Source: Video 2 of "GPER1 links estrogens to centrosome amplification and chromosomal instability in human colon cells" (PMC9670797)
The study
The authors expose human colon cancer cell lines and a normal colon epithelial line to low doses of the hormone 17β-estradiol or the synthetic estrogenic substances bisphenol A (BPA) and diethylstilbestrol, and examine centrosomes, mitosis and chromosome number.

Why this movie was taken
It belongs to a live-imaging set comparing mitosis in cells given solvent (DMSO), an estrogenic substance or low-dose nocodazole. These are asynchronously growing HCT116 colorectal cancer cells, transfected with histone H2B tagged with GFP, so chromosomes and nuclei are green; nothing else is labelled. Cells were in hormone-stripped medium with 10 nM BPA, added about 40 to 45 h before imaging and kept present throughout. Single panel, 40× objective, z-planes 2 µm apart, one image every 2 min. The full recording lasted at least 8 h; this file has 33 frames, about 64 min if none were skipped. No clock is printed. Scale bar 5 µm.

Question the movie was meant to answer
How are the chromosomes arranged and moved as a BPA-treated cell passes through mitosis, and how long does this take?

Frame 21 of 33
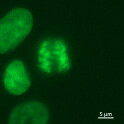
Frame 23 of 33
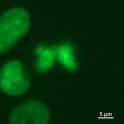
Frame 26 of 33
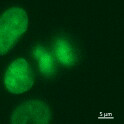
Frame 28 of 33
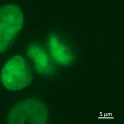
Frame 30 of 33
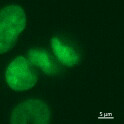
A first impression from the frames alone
Both daughter sets are two-lobed, with the notch at a similar, mirrored position. Seen: in frames 23 to 26 the near set has a lump separated from its main mass by a notch on the outer, pole-facing side. In frames 28 to 30 the far set has a notch on its own outer side, also between a narrower end lobe and a thicker main mass. Both small lobes lie at the end closer to the large upper neighbour. The notes treated the lump and the notch as separate features. Inference: they may be one mirrored feature, showing in each set as it comes into best focus, and inherited from how the metaphase plate was organised. If each spindle end contained two closely clustered poles, left over from the X-shaped stage, each set could be gathered into two lobes. A single pole wrapped by chromosomes can also leave one hollow per set, so the mirrored position is the clue, not the notch itself.

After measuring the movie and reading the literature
Notched daughter chromosome sets occur in control cells too
As this cell divides, each new chromosome set is dented on the side facing away from its twin, but the dents are both clear in only three frames and match no better than dents from unrelated cells, and a solvent-treated cell shows paired dents too, so they are not evidence of extra spindle poles.

The test that could settle the proposed cause, pole markers with z-stacks, cannot be run here. What follows concerns shape only.

After anaphase each daughter chromosome set is a thin plate facing its pole. The first reader saw notches on the outer side of both sets in a BPA-treated cell and suggested that they mirror each other because each spindle end holds two clustered poles.

The notches exist. I outlined each set and measured the deepest concavity away from the sister. The near set is notched by 0.45-0.95 µm in frames 22-29. The far set is nearly smooth in frames 23-27, notched by 0.50, 0.77 and 0.51 µm in frames 28-30, then smooth. Both are notched in 3 of 12 frames; their positions clearly match in one (frame 29), are ambiguous in frame 28 and differ in frame 30, where the near set touches a neighbour. The mean mismatch (0.25 of set length) is no smaller than between notches of different cells (0.16). Mass along each set has one peak in 24 of 24 sets, so 'two-lobed' is too strong.

The other movies decide it. Outer notches occur in 4 of 5 other cells and in both sisters at once in 3 of 5, including the DMSO cell, where frame 19 matches within 0.06 and frame 20 reaches 1.10 µm. The other BPA cell, described as transiently multipolar, has none above 0.29 µm. Each condition is one or two cells and anaphase is short in V1 and V6, so no frequencies can be given; the DMSO cell is enough to show that the shape does not need BPA.

Against my reading: the near lump is rounder and lasts longer than the controls' notches; the DES cell, also transiently multipolar, has paired notches; and blurring frame 29 to the sharpness of frame 26 leaves the far notch at 0.51-0.65 µm, so defocus alone does not explain why it was absent earlier. The notch appears at the largest frame-to-frame jump (27 to 28), so a change in plane, tilt or true shape remains open.

The best account, partly inferred, is an ordinary curved or uneven plate seen at changing tilt. Sister plates are copies of one metaphase plate, so loosely similar shapes are expected. Doubled poles at both ends would also need more extra centrosomes than the single one the authors mainly infer.

The paper shows this cell in Fig 4A row 1 only to about frame 23-24 and does not discuss daughter-set shape. Bending of segregated chromosomes around poles is known in a stronger, drug-induced form (PMC12669695), and pole coalescence in colorectal cells is established (PMC2719800). Nothing supported is left as new.

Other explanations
1. Two closely clustered poles at each spindle end, left from the X-shaped stage (about 3%). The needed test, pole markers with z-stacks, cannot be run. For: this cell had the starred multipolar arrangement (Fig 4A) and the authors hypothesise coalescence. Against: paired notches in DMSO and nocodazole; none in V6 (BPA, multipolar); no second mass peak; match no better than chance; the authors infer mainly one extra centrosome per cell, which predicts doubling at one end. V3 (DES), also described as transiently multipolar, does have paired notches in one frame, and second mass peaks, which weakly favours the idea.
2. Two unrelated features: a few chromosomes off the main mass in the near set, and a narrow tongue in the far set (about 13%). For: different look, mostly different frames, unmatched in frame 30. Against: close in frame 29.
3. Pressure from neighbouring nuclei (about 4%). For: near set touches the lower-left nucleus from frame 30. Against: its notch starts in frame 22; the far set has no visible neighbour on its outer side.

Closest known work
PMC12669695 (opened, passages) is the nearest: segregated chromosome sets and new nuclei bend around NuMA-rich poles in HeLa when Aurora A is inhibited. Same: pole-side concavity of daughter sets. Different: drug-induced, lasting about an hour or more, poles labelled; here mild, brief, unlabelled and also in DMSO.
PMC2719800 (opened, passages): multipolar prometaphase spindles coalesce to bipolar ones in colorectal lines HT-29 and SW620 (HCT116 for comparison), some with more than one centrosome at one pole. Same: pole coalescence. Different: concerns lagging chromosomes, not daughter-set shape.
PMC4350100 (opened, passages): lobulated G1 nuclei after YB-1 knockdown. Different: nuclei, not anaphase sets.
PMC9670797 (source): see above.
Left as new: nothing supported; only the untested idea that matched lobes could record doubled poles.

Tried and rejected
Two-lobe mass profile: single peak in 24 of 24 main-movie sets. Position matching against other cells: no excess match. Blur alone as the cause of the far notch's absence in frame 27: works for frames 28 and 30, fails for frame 29, so my first 'focus' account was narrowed. Mirrored position as a treatment clue: DMSO frame 19 differs by only 0.06. V3 frames 27-28 were mis-segmented and dropped. Searches found no report of lobed sister sets as a marker of clustered poles.

